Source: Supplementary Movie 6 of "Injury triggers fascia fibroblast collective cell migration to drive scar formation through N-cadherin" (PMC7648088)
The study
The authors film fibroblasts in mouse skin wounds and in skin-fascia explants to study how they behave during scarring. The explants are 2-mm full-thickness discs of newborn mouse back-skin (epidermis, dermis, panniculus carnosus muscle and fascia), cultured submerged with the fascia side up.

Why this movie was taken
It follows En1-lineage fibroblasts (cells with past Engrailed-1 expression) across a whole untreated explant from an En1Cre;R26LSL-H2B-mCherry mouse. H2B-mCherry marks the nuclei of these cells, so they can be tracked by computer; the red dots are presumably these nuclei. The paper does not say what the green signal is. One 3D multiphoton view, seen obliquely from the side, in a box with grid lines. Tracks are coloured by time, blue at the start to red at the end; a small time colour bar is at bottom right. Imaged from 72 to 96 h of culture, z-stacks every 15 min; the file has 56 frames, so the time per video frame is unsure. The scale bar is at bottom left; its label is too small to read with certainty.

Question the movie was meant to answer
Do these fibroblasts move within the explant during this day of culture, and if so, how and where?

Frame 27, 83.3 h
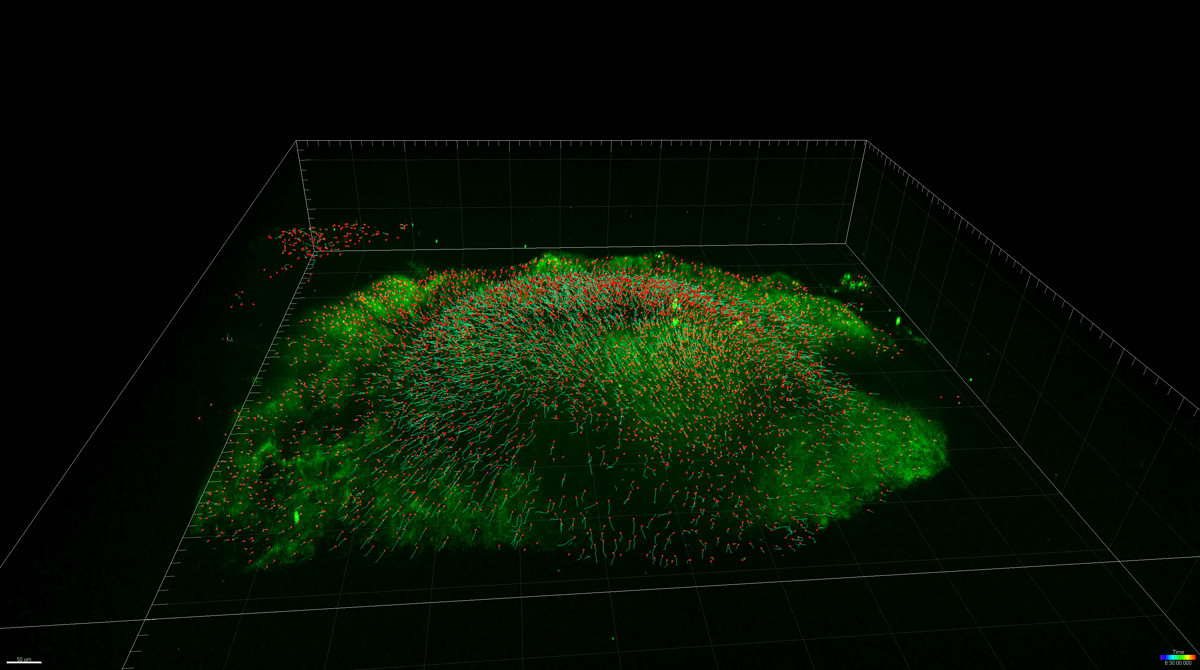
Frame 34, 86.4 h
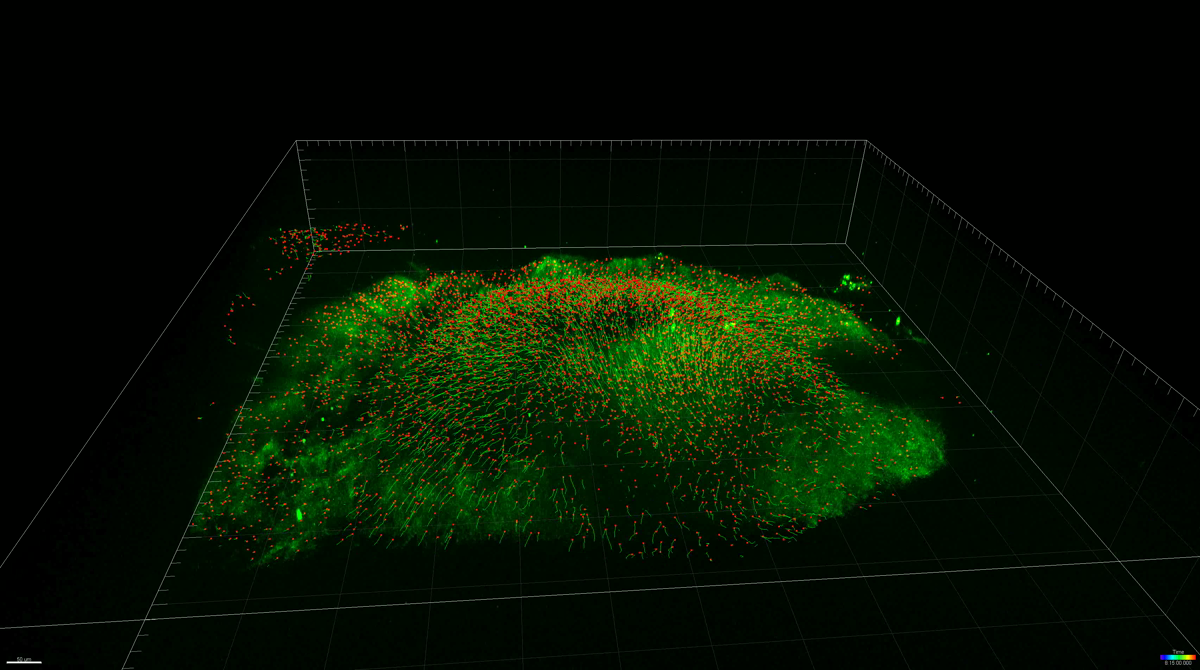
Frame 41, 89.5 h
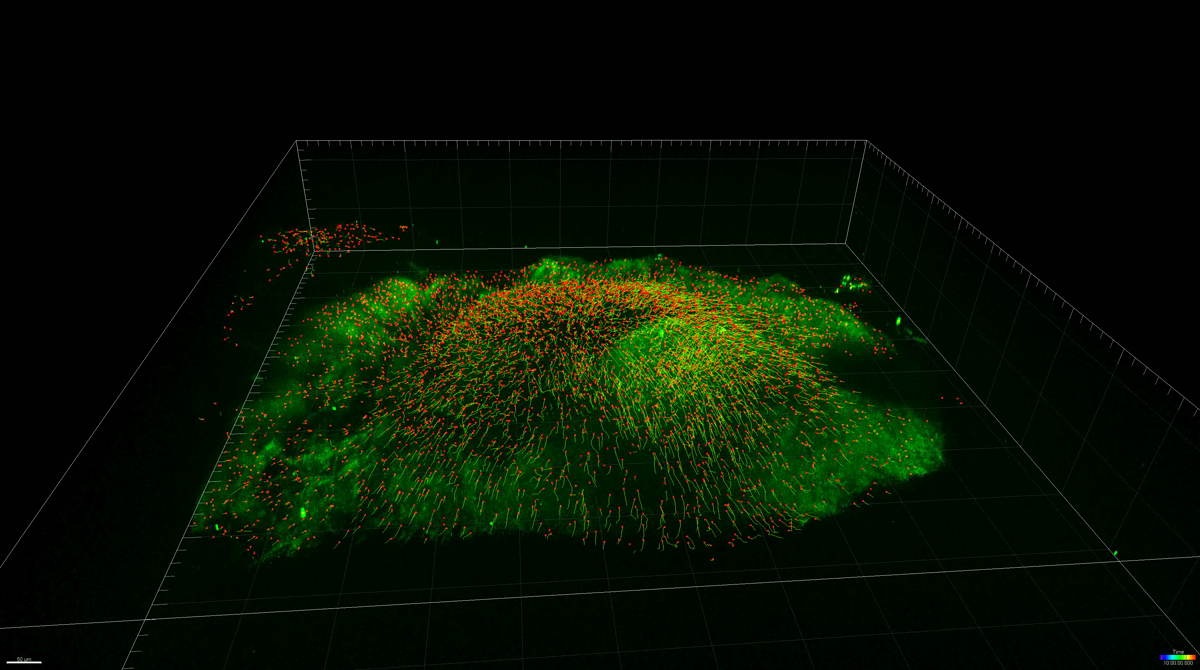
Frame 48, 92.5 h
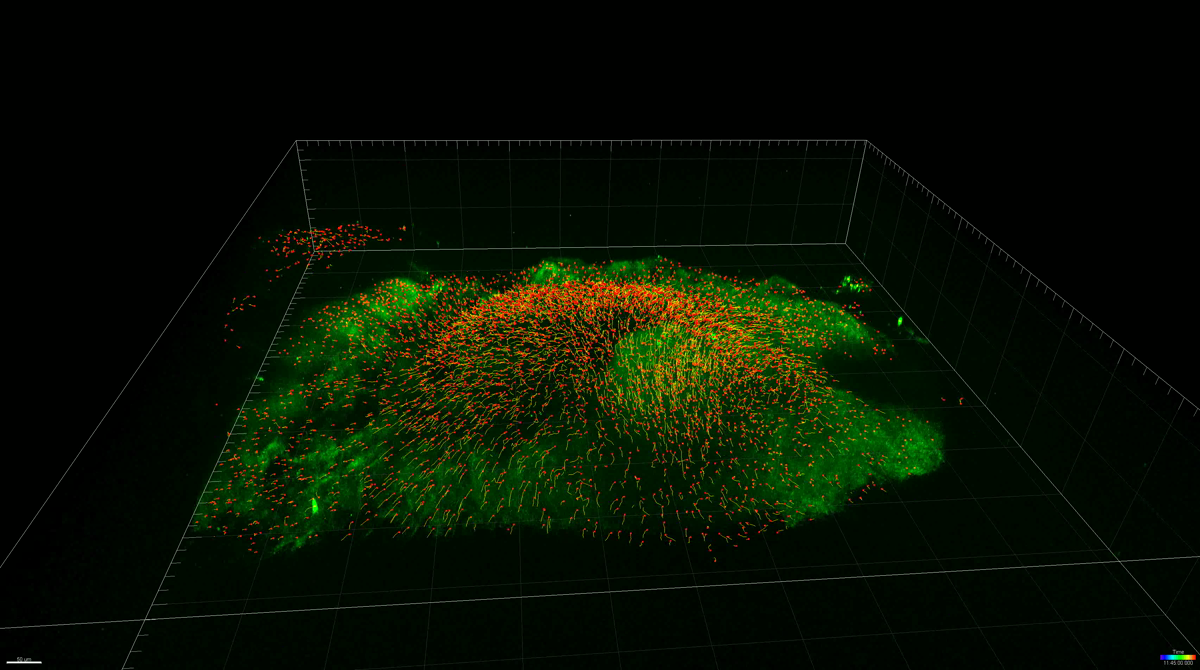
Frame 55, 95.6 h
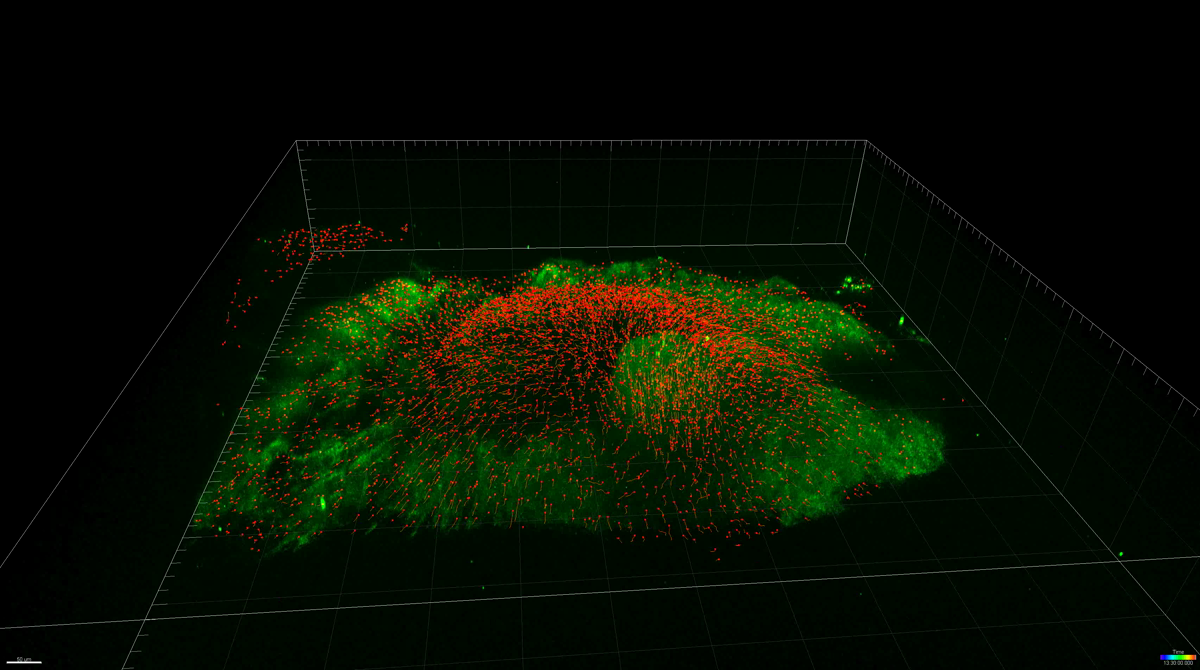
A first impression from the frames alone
Abrupt, local, irreversible jump of the patch within an otherwise steady flow. Seen: between the 87.7 h and 89.0 h labels (about 9 to 9.5 h on the clock), patch nuclei and those on its near side shift together. Their tracks lengthen sharply and the patch edge becomes compact, while the flank, far arc and detached nuclei do not share the jump. The tissue does not return afterwards. Known: actomyosin contraction of a collagen tissue usually gives smooth shortening, whereas a step suggests a threshold. Inference: an attachment (fascia to muscle, or tissue to dish) may have torn, or a compressed sheet may have buckled by snap-through. The patch already looked domed and sharper-edged just before the jump, which fits loading toward an instability. Scar contraction may therefore include discrete yielding events.

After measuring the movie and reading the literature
Contracting skin explant suddenly slips at one edge
In one cultured piece of mouse skin that is slowly contracting, tissue near one edge suddenly moves inwards by about one or two nucleus lengths within 15 minutes, slows over about half an hour and does not spring back; what caused it was not tested.

What is not shown comes first. The cause of this event was not tested: no movie opened shows a tear, depth motion could not be measured, and it is one event in one explant. In the only other untreated back-skin explant I opened, the evidence is mixed.

The event itself is real. The explant contracts slowly, its fibroblasts flowing toward a central mound. Movie 5 appears to show the same explant from above, with a 15-minute clock and no drawn tracks. In both views, tissue between the mound and the near margin lurches inward between 9:00 and 9:15. From above, the fastest site goes from 1-3 px per frame to about 17 px, then 9, 5 and 3. At about 1 micrometre per pixel, inferred from nucleus size, that is one or two nucleus lengths. Motion speeds up one to three frames earlier, decays over about 26 minutes and is not reversed. Of 547 sites, 409 take little or no part. Two nuclear sites outside the rim and one detached group stay still, so it is not a stage step; the smooth gradient rules out a tile shift. Compression keyframes probably disturb the pixels one frame earlier but move nothing.

My favoured reading, at about even odds, is that a local hold failed and the sheet recoiled. The largest movement lies inside the rim, which moves half as far, and the mound barely moves. Fibroblast-filled collagen cut from its anchors also moves fast then slowly (PMC6650198), though its fast phase lasts 2-10 minutes, shorter than here. No gap opened, and a steep slope could mimic stretch at the rim. Buckling or an active contraction pulse remain possible.

The paper plots this without describing it. Fig. 3i has speed peaks at about 9.3 and 11.75 h; mine fall at 9.25 and 11.75 h. The authors speak of 'periodic shrivelling and relaxation'. Here the first peak is a single local, one-way event, and the second is a nearly uniform shift that also carries debris.

Repeats are weak. An Exherin-treated explant has one similar one-flank step. In Movie 4 one site surges, a second builds slowly and stops abruptly, and a third does neither. The one oral explant measured has no such step, but it barely moves.

What is left as new is modest: where and how one published speed peak arises. Spontaneous local yielding in such explants was not found in my few searches, though failure of contracting microtissues is a remembered lead. Figs 1 and 4-7 were not opened. Faster imaging with collagen signal would decide the cause.

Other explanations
(1) Snap-through or fold of the domed sheet (about 20%). For: the patch domes and sharpens beforehand. Against: the patch hardly moves and the tail is long. Missing test: z displacement.
(2) Active contraction pulse, the paper's 'periodic shrivelling and relaxation' (about 17%). For: inward direction, gradual lead-in, slow tail, authors' reading. Against: one event in 13.75 h at this place and no relaxation back. The other late speed peak (11:30-11:45) is a nearly uniform shift that includes debris. Missing test: myosin or calcium reporter.
(3) External disturbance such as an agarose slip or bubble at one edge (about 10%). Against: debris just outside the rim did not move.
(4) Stage, focus, tile or tracking artefact (about 3%). Against: the Movie 5 checks above.

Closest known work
PMC7648088 (source, opened): plots the speed peak but reads it as periodic and does not localise it.
PMC6650198 (opened, passages), nearest known mechanism: fibroblast-filled collagen matrices released by the experimenter recoil within 2-10 min, then contract slowly. Same: fast-then-slow inward movement. Differs: deliberate whole-gel release and a faster fast phase.
Left as new: the location, shape and one-way course of one spontaneous local step in a skin-fascia explant, and hence a different reading of one published peak.
PMC8396603 (opened, passages): fascia review, no such release in the passages read.
PMC11244807 (abstract only): compressive instabilities in modelled collagen.
'Necking and failure of constrained 3D microtissues': remembered, not returned by search; if as recalled, a close precedent for spontaneous failure under cell tension.

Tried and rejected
Codec keyframe explanation: frame-difference bumps every 12 frames, one frame early and without matching displacement. Cells sliding over a still green layer: suggested by the main movie's green channel, rejected because in Movie 5, without drawn tracks, the green dome edge moves with the nuclei. First displacement grid saturated at 10 px; redone. Main-movie detached group as a control: dropped, fixed box line in the window. A check failed; a check returned nothing. Template scores above 1 at the small isolated nucleus are invalid and ignored. A general claim that such steps mark back-skin but not oral tissue: dropped, since Movie 4 is ambiguous and only one oral explant was measured. z displacement could not be measured from a rendered view.

